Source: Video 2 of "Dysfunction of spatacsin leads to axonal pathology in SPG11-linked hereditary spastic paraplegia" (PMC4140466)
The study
The authors examine where spatacsin is found in neurons and what it does there, using neurons derived from SPG11 patients' stem cells and mouse cortical neurons in which spatacsin is knocked down with siRNA.

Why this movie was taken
It is one of a pair of example recordings of synaptic vesicle movement, one with siRNA against SPG11 (siSPG11) and one with control siRNA (siLuc). By file number and supplementary caption this is the siLuc control; nothing printed in the frames confirms it. Cultured mouse embryonic (E15) cortical neurons were transfected after 4 days with siRNA plus synaptophysin-mCherry, which marks synaptic vesicles, and filmed live 16–24 h later by inverted fluorescence microscopy. Single grayscale panel; bright signal is synaptophysin-mCherry. The magenta arrow (pointing up) gives the anterograde direction, away from the cell body. Methods: 1 frame per second for 10 min; the file has 601 frames. No scale bar or clock.

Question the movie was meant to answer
Do labelled synaptic vesicles move along this neurite, how many, in which direction and how fast?

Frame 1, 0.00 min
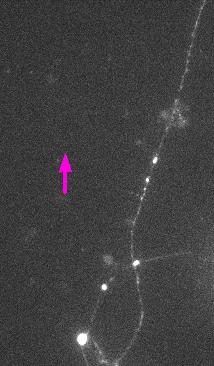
This is a young mouse cortical neuron, about five days in culture, whose neurites act as supply lines between the cell body and future presynaptic sites. The cell body makes synaptophysin and other vesicle proteins and ships them as precursor membranes. In other neurons, kinesin-3 motors such as KIF1A carry these outward along microtubules, while dynein brings cargo back; carriers also pause and exchange at presynaptic sites. Control siRNA against luciferase, a gene the mouse lacks, should leave spatacsin in place, so this neurite should give the baseline for vesicle number, direction and speed.

At the start, the neuron has already delivered synaptophysin-mCherry far along the process: faint, beaded label runs along the shaft between a few much brighter clusters. One sits where a thin side branch meets the main neurite, and several smaller ones line up farther out, anterograde of it. The brightest bodies are probably pooled vesicles or endosomal membrane in varicosities or nascent presynaptic sites, although overexpressed protein or degenerating neurite could look similar. The fainter beads are better candidates for travelling carriers, but many are near the resolution limit, and label in the plasma membrane may contribute. One frame cannot separate moving from parked cargo.

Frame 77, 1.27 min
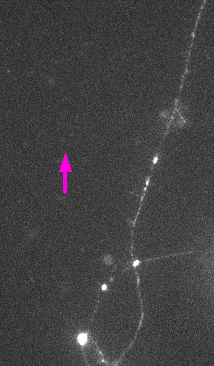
The neuron keeps most of its synaptophysin parked while small amounts shift between sites. The largest clusters, including the one at the branch point, hold their positions for over a minute, which suits anchored vesicle pools or stalled membrane better than cargo in transit, though degenerating material would also sit still.

One mid-sized packet does move. It stays put at first, then creeps about its own length toward the cell body between roughly 0.2 and 0.65 min, edges slightly back by about 0.9 min and settles beside a smaller bead. Its bright distal neighbour stays fixed, so this is not drift. A brief dynein pull against opposing kinesins or tethers could explain it, as could vesicles redistributing within a loose pool.

Farther out, a faint bead already present on the distal shaft nearly doubles in brightness between about 0.5 and 1.3 min. Just before, a patch of label distal of it slides toward the cell body, from the start to about 0.55 min, and fades as it nears the bead. The resident pool was therefore probably fed by a short retrograde movement and held what arrived, although the last step into the bead is too faint to follow.

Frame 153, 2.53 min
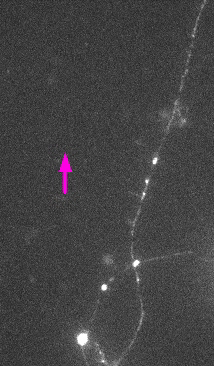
The neuron brings two small synaptophysin beads together beside the mid-sized packet, one moved inward and one outward. The bead that lay next to the packet leaves it at about 1.33 min and travels toward the cell body until about 1.6 min. A second bead, which had sat near the base of a thin side protrusion since the start, moves outward a similar distance between about 1.6 and 2.0 min. They meet part-way and form one compact bead by about 2.1 min, brighter than either was just before. Dynein probably drew one and kinesin the other to a shared holding site; whether the membranes fused or merely lie together is not resolved.

Farther out, the pool that had brightened on the distal shaft does not stay wholly parked. At about 2.4 min it dims and part of its label slips outward over some 12 to 15 s, while the rest stays behind. Another bead beyond it also creeps outward between about 1.9 and 2.4 min. Resident pools thus both receive and release label here.

In the dim, spread-out membrane beside the distal shaft, a small bead runs outward along a side sprout and joins the bead near its tip at about 1.6 min. Just proximal to the branch point, another patch sharpens into a stationary bead. All these moves are short, and no carrier makes a long run along the shaft.

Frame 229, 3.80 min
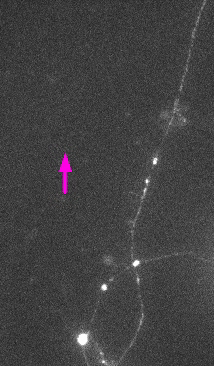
The neuron now shifts a small packet outward rather than toward the cell body. The bead that had formed near the base of the thin side protrusion leaves it between about 2.75 and 3.5 min, closes roughly a quarter to a third of its gap to the mid-sized packet, then slows, slightly elongated along the shaft. The packet is nudged outward for a few seconds near 3.0 min and returns, while its distal neighbour does not follow, so the neurite has not simply been stretched or shifted. Anterograde kinesin probably won a brief contest with dynein or local tethers, although vesicles spreading within a shared pool could look similar. This weakens the idea of stable capture at the protrusion.

Farther out, the distal pool keeps fading at its site after part of its label left outward at about 2.4 min. By 3.80 min it barely stands out from the shaft; no further piece can be followed leaving, so the remainder probably dispersed in small amounts or bleached. The branch-point cluster, its proximal bead and the other large deposits stay put.

Most label is therefore immobile and the moves are short. In rat cortical axons of similar age, synaptophysin carriers move at about 0.2 micrometres per second on average, pausing for about 100 s at a time [PMC3103415]; slow, interrupted steps alone therefore do not mark this neurite as abnormal.

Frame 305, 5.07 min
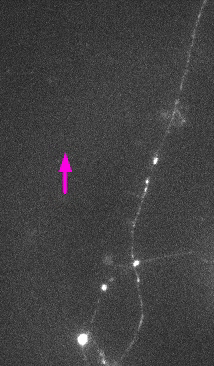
The neuron releases a little synaptophysin from the branch-point cluster while its other large stores hold. At about 4.4 min label starts to move outward from the cluster's distal edge along the main shaft, and by about 5.0 min it has become a distinct bead just anterograde of the cluster, where it stops. This is a short outward step, probably kinesin-driven, though a tubule extending from the stored membrane and pinching off would look the same. The cluster itself does not visibly shrink, so only a small part of it is mobile.

The small packet that had shuffled outward advances a little more. It tightens into a bead by about 4.65 min, just short of the mid-sized packet, which does not move. A clear gap remains between them, so the step ended in another pause, perhaps because carriers were re-tethered or opposing motors balanced.

The bead just proximal to the branch point and the larger deposits stay in place. On the distal shaft, a thin side process with a bright node has been drawing its node in toward the shaft since about 2 min and continues to do so, which fits a retracting filopodium or a fine neurite sliding across. The dim, spread-out membrane with a forked edge also persists. No carrier makes a long run along the shaft.

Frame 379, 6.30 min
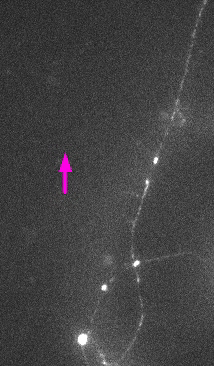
The neuron loosens the small packet that had compacted just short of the mid-sized one. It stays a separate bead until about 5.5 min, then from about 5.7 min becomes a streak along the shaft. By 6.30 min its label runs almost continuously into the mid-sized packet, which has not moved. The streak and bead forms have now alternated, which favours a loose group of small carriers held near one site over a single rigid organelle. In young hippocampal axons, synaptophysin-bearing aggregates are often mixtures of tubules and vesicles up to a micrometre or more long [PMC6971973], so one flexible tubular-vesicular body could also spread this way. No carrier is seen crossing into the packet, so fusion or delivery is not shown.

The bead released from the branch-point cluster stays where it stopped, as do the cluster, its proximal bead and the larger deposits. Near the far end of the shaft another bead creeps outward between about 5.0 and 5.7 min and then holds, a further short anterograde step. The thin side protrusion beside the loose group carries a faint spot a little off the shaft, as it has from the start, so this is standing label rather than new entry. No directed long-distance run occurs.

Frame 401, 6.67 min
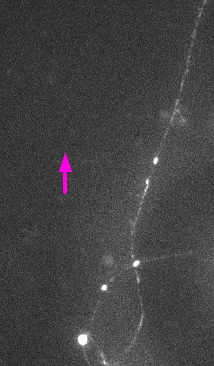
The neuron keeps its stores parked, and the loose group beside the mid-sized packet stays drawn out along the shaft for nearly the whole interval. A slight dip in label between it and the unmoved packet begins to return only toward 6.67 min. Several small carriers held close together would give this pattern better than one organelle being absorbed, although a tubule varying in thickness could look similar. Delivery into the packet remains unshown.

Just proximal to the dim membrane on the distal shaft, a small patch of label that bulged off the shaft at about 6.2 min becomes drawn out along it by about 6.5 min. A small sprout folding back onto the shaft would do this, as would label spreading within it.

At the branch-point cluster, a faint process links it to the bright deposit on the neighbouring thin neurite, roughly in line with the side branch opposite. The "branch point" may therefore be a place where a second fine neurite crosses or contacts the first, so the cluster could belong to either one. The faint spots along that thin neurite keep their places throughout, so it carries standing label rather than visible traffic.

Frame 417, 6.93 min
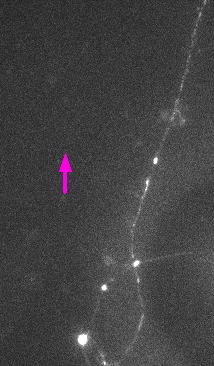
The neuron still holds nearly all its synaptophysin in place, and the main activity is that the loose group beside the mid-sized packet gathers up again. Its streak, which had run almost into the packet, shortens from about 6.7 min into a bead set back from it, with a shallow but consistent dip between the two by 6.93 min. The packet does not move. Earlier near-contact was therefore not fusion. Small carriers drawn back to a shared tether would do this, as would a tubule shortening.

The bulge of label on the distal shaft, now lying along it, shows no onward movement. The bead released from the branch-point cluster also keeps its place. At the bend between the cluster and this group, faint label and a dim body just beside the shaft stay put as they have since the start, so they look like standing label or a small side protrusion rather than a travelling carrier. The faint process from the cluster to the neighbouring neurite is near the limit of detection, and its apparent breaks carry no information about transport. No directed run occurs over these 16 seconds.

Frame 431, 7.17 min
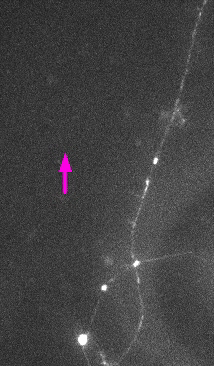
The neuron moves no resolvable synaptophysin cargo over these 14 seconds. The branch-point cluster, the beads on either side of it and the large deposits all hold position. The loose group beside the mid-sized packet remains the compact bead it had become, with a shallow dip still separating it from the packet, so it has neither dispersed nor joined it. Tethering, or motors in balance, would keep it there.

The dim spot beside the neighbouring deposit stays put throughout, and the faint process between that deposit and the branch-point cluster follows the same path as before. Its apparent gaps are within noise, so a second fine neurite crossing or touching here remains likely, although a branch is still possible.

At the bend in the shaft, a dim rounded body lies just beside the main label and gives it a slightly forked outline. That fits a small side protrusion with label at its base better than a paused carrier. With nothing moving, this interval mainly shows how stable the resident pools are on a scale of seconds.

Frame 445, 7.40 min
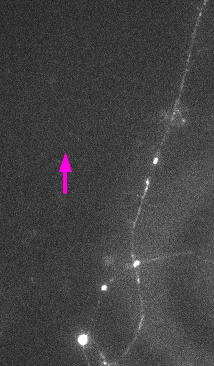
The neuron again transports no synaptophysin cargo that can be followed over these 14 seconds. The branch-point cluster, its proximal bead and the large deposits keep their places, and the loose group beside the mid-sized packet remains a compact bead separated from it by a shallow dip.

The bead just anterograde of the branch-point cluster is also steady. It came out of the cluster between about 4.4 and 5.0 min and has since neither moved on nor gone back, so this carrier or membrane fragment has paused for more than two minutes within its own length of the store. Long pauses at fixed sites are usual for such carriers in young cortical axons [PMC3103415].

Nearer the cell body, an elongated stretch of label on the curve of the shaft also holds its position. Stalled carriers, a membrane tubule or a slight thickening of the neurite would all fit. Immobile material therefore includes faint label as well as the brightest bodies, so faintness alone is a poor guide to which carriers are travelling.

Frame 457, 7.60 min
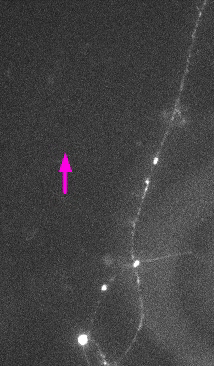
The neuron still keeps its synaptophysin parked: over these 12 seconds the branch-point cluster, the beads on either side of it, the mid-sized packet and the large deposits all hold position, and no carrier makes a run. Beside the packet, the loose group remains one compact bead with a clear dip before the packet, showing neither delivery nor departure.

The elongated label on the proximal curve begins to change. It fills the bend at 7.45 min, and its outer end is still bright at 7.60 min while a little label gathers at the cell-body end. The shift is small so far, and nothing leaves it.

The thin side process can be traced past its usual visible end, bending back toward the cell-body side. It is therefore probably a longer fine neurite with sparse label rather than a short protrusion, which fits a second neurite crossing at the branch point but does not exclude a true branch. The few faint spots along it do not move, so it gives no sign of cargo entering from the cluster.

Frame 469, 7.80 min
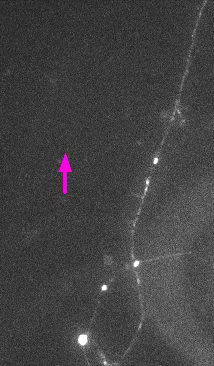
The neuron continues to hold most of its synaptophysin in place, but the elongated label on the proximal curve of the shaft condenses toward its cell-body end. It stretches around the bend at first. From about 7.70 min the proximal end is brightest, and by 7.80 min it is a short, compact body while the outer part has dimmed. The branch-point cluster and its proximal bead do not shift, so the neurite itself has not moved. Small carriers gathering at a tether, perhaps with a slight dynein pull, would do this, as would a tubule contracting. The label is redistributed within its own length and none leaves, so I would call it a local retrograde redistribution rather than a transported vesicle.

The loose group remains a compact bead set back from the unmoved mid-sized packet, with a steady dip between them. Both it and the bead released from the branch-point cluster are pausing. The faint link between the cluster and the neighbouring deposit keeps its path, which keeps a crossing neurite plausible, but no cargo can be followed along it.

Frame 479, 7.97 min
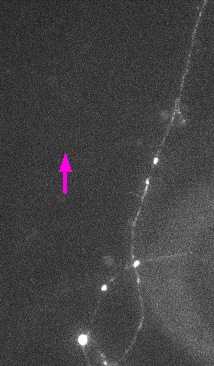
The neuron makes no net transfer of synaptophysin along the shaft over these 10 seconds. The condensation on the proximal curve holds: label stays concentrated at its cell-body end while the outer part of the bend remains dim, and no bead leaves toward the cell body. A change that persists like this is more than flicker. It suggests that small carriers or a contracted tubule have been caught at a proximal tether, probably after a slight dynein pull, although the motor itself is not reported here.

The loose group begins the interval as a compact bead with a clear gap before the mid-sized packet. By 7.97 min the gap has become shallower as the group's outer edge spreads toward the packet, which again does not move. This is a small outward loosening and not yet contact.

The branch-point cluster, the beads on either side of it and the neighbouring deposit, with the dim spot beside it, hold their places. Local rearrangement without long-range travel remains the pattern.

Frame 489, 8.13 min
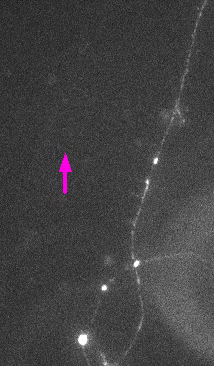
The neuron makes no long synaptophysin transfer over these 10 seconds, but the loose group starts to edge outward. Its brightest part shifts slightly along the shaft toward the mid-sized packet by 8.13 min, and the dip between them is shallow. The packet and its distal neighbour hold their places, so the group is moving relative to them. A weak kinesin pull or carriers spreading along a shared tether would fit.

The bead just proximal to the branch point looks broader and dimmer along the shaft than it was at 5 to 7 min, without leaving its site. Several small carriers held there could be loosening; the neighbouring deposit has not broadened, so focus alone is an unlikely cause.

On the proximal curve the label stays concentrated at its cell-body end, with nothing departing, so local tethering still explains it better than export.

The thin side process can again be traced past its usual end, bending toward the cell-body side, which supports a longer fine neurite. Crossing versus branching is still open.

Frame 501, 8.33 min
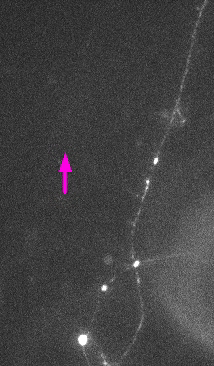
The neuron makes no directed long-range synaptophysin transfer over these 12 seconds. The loose group gathers itself again into a compact bead by 8.33 min, with a clearer dip before the mid-sized packet, but it now sits slightly closer to the packet than it did a minute ago. It has therefore taken a small outward step and paused. The packet has not moved and no bead enters it.

The bead just proximal to the branch point stays at its site in the looser form it had taken. Second-to-second differences in its outline are no larger than the noise of such faint label, so they say nothing about motors. The proximal-curve label also stays put, still brightest at its cell-body end.

The faint link from the branch-point cluster to the neighbouring deposit lies along the same path as before, while the dim spot beside that deposit holds still. This favours a real fine neurite, but whether it crosses or branches remains open, and no cargo is seen travelling along it.

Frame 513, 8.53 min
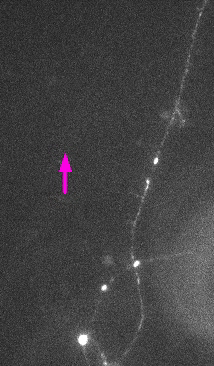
The neuron keeps its synaptophysin parked over these 12 seconds, apart from a further small outward step by the loose group beside the mid-sized packet. The group starts as a compact bead with a clear dip before the packet. By 8.53 min it lies closer, and the dip has narrowed and become shallow, while the packet and its distal neighbour have not shifted. The two are still separate bodies, so this is approach and not fusion or delivery. A weak outward kinesin pull on small carriers could do this, as could vesicles pooling toward the packet or a tubule shortening.

The bead just proximal to the branch point stays loose at its site. The proximal-curve label stays at its bend, still brightest toward the cell body, which again suits local tethering. The bead just anterograde of the cluster and the dim spot beside the neighbouring deposit also hold, and no cargo moves along the faint link between cluster and deposit.

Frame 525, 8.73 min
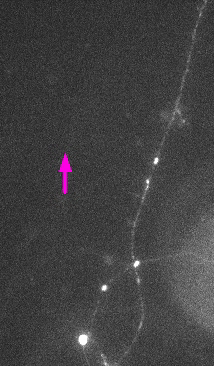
The neuron carries the loose group still closer to the mid-sized packet, and nothing else moves over these 12 seconds. By 8.73 min a distinct small bead sits just on the packet's cell-body side with a shallow dip in label between them, nearer than at 8.33 min, while the packet and its distal neighbour hold position. The two have not come apart; the bead is continuing the slow outward approach that began at about 8.0 min. Separate small carriers drawn toward a common holding site explain this well, though a shortening tubule could still do so.

The bead just proximal to the branch point stays at its site in its loose form. The label on the proximal curve is still brightest at its cell-body end, so neither pool feeds a directed run.

The neighbouring deposit keeps its dim spot. That spot and the faint link to the branch-point cluster vary from view to view only within noise, so no spread of label along the fine neurite is shown.

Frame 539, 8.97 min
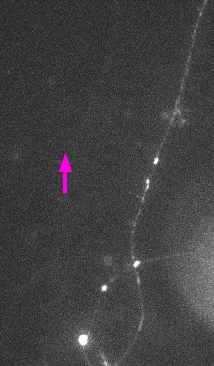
The neuron brings the small bead almost against the mid-sized packet. Over these 14 seconds the dip between them nearly disappears, while the packet holds position, so the approach begun near 8.0 min has continued rather than reversed. The bead is still visible as a bulge on the packet's cell-body side, and the images cannot distinguish touching carriers from fused membrane. Carriers pooling at one holding site would fit, perhaps a nascent presynaptic site, though no marker here identifies one.

The dim spot beside the neighbouring deposit stays at the same place, as a small parked pool would. The bead just proximal to the branch point and the proximal-curve label also stay put; the latter is still weighted toward the cell body, though less strongly than at 8.0 min.

On the distal shaft, the node of the thin side process, which had drawn in close to the shaft by about 8 min, begins to move away again. That process is therefore motile, as a filopodium or a loosely attached fine neurite would be, although its label does not report what drives it.

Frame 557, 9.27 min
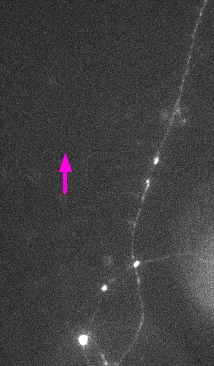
The neuron draws the small bead up against the mid-sized packet. From about 9.0 min the bead no longer has a peak of its own; its label forms a shoulder on the packet's cell-body side with a faint tail trailing toward the cell body, while the packet and its distal neighbour hold position. Small carriers have therefore joined the packet's site after a slow outward approach of about a minute. Whether their membranes fused is not shown, and a tubule contracting onto the packet would look the same.

On the proximal curve, label that had been brightest at its cell-body end since about 7.7 min becomes more evenly spread by 9.27 min. No bead leaves in either direction, so carriers gathered there have probably relaxed again rather than been exported.

The dim body beside the bend in the shaft persists, supporting a small side protrusion. On the distal shaft, the node of the thin side process continues to move away from the shaft. The bead just proximal to the branch point stays put, so parked material still dominates.

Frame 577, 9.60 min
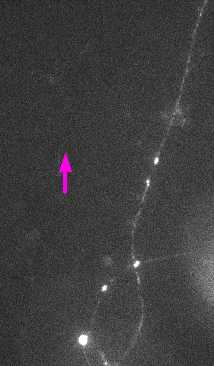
The neuron makes no directed long-range synaptophysin transfer over these 20 seconds. The branch-point cluster, the neighbouring deposit, the mid-sized packet and its distal neighbour all hold position. The small carriers that reached the packet stay against its cell-body side, so packet and carriers now form one elongated body with a dimming tail. The contact has lasted for more than half a minute, unlike the looser near-contact at about 6 min. That favours joining a common pool, though not necessarily fusion.

The bead just proximal to the branch point stays in its loose form, and the proximal-curve label is now spread fairly evenly, with nothing leaving either. The dim body at the bend keeps its place; its outline varies only within noise.

As a presumed control, this neurite has shown mostly parked label plus a set of short shifts in both directions, each ending in a pause. No carrier as bright as the faint resident beads has made a sustained fast run along the main shaft, even when every distinct view is followed. Only dimmer carriers could have passed unseen.

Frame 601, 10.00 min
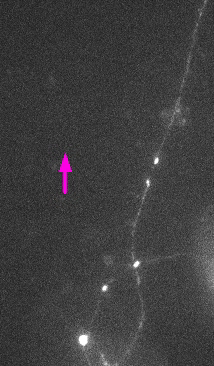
The neuron ends the recording with its synaptophysin still mostly parked and makes no transfer that can be followed over these 24 seconds. The branch-point cluster, the neighbouring deposit, the mid-sized packet and its distal neighbour all hold position. The small carriers remain against the packet's cell-body side as part of one elongated body. The bead just proximal to the branch point stays loose at its site, and the bead released from the cluster is still parked just anterograde of it. No cargo moves along the faint link to the neighbouring deposit; whether that fine neurite crosses or branches stays unresolved.

Over ten minutes, this presumed control neurite held far more label stationary than it moved. It did make several short shifts, more of them outward than toward the cell body, none covering more than about half the gap between the packet and its distal neighbour. Probably most of this label is anchored pools or stalled membrane, with brief motor pulls on a few carriers. Without a scale bar these shifts cannot be given true speeds, and any effect of losing spatacsin needs the siSPG11 recording and many more neurites.

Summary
Young neurons make synaptophysin in the cell body; kinesin-3 motors carry it outward in vesicle precursors [PMC10959120], and dynein returns cargo. In rat cortical axons of similar age these carriers average about 0.2 micrometres per second and pause for about 100 s at a time [PMC3103415]. In this presumed control neurite, synaptophysin-mCherry reports mostly the parked part of that system. The branch-point cluster, the neighbouring deposit and the large deposits held their places from 0.00 to 10.00 min.

Against that background, small amounts of label moved short distances. The mid-sized packet crept toward the cell body (0.2–0.65 min). A small bead beside it moved inward at 1.33–1.6 min, another moved outward at 1.6–2.0 min, and they met as one bead. That bead advanced outward (2.75–4.65 min), loosened at about 5.7 min, re-formed from about 6.7 min, edged outward again from 8.0 min and lay against the packet from about 9.0 min to the end. A distal pool gained label in the first minute and released some outward at 2.4 min. The branch-point cluster shed a bead outward at 4.4–5.0 min. Opposing motors and loose tethers probably explain this, although flexible tubular membrane remains possible.

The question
The movie answers it partly. I could follow about six short outward shifts and three toward the cell body along the main shaft, each ending in a pause and none longer than about half the gap between the packet and its distal neighbour. They are not a vesicle count, because each body may hold several carriers. Without a scale bar I cannot give speeds. Following every distinct frame, at its labelled spacing of about 2 s, shows no sustained fast run by a carrier as bright as the faint resident beads; only dimmer carriers could have been missed. The companion siSPG11 recording does show longer directed runs, including one outward between about 5.3 and 7.8 min that covers roughly a quarter of the traced process. This single pair therefore does not show more movement in the control. One neurite per condition, with the assignments resting on captions alone, cannot show what spatacsin does.

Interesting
1. Resident pools exchange label. A bead left the branch-point cluster and stopped beside it for five minutes, and a distal pool was fed and then gave up label within about two minutes. Local stores may be small depots rather than dead ends. I am fairly confident of the movements, unsure of the motors. Test by photoconverting one pool, with kinesin or dynein inhibition.

2. The small carriers approached the packet, drew back, then joined its site for the last minute. This could be assembly of a vesicle pool at a nascent presynaptic site; fusion is not shown. In young axons such aggregates form without dendritic contact [PMC6971973]. Test by super-resolution imaging with bassoon or synapsin, and by disrupting actin.

3. The neurite's edges are motile while its stores are not. A thin distal side process drew its node toward the shaft from about 2 to 8 min and then moved it away, and a small bulge below the veil-like membrane was drawn along the shaft from about 6.2 min; the veil itself persisted. These may be filopodia, or in the first case a crossing neurite. Confidence is moderate for the motion, low for identity. Test with membrane and F-actin markers in z-stacks.

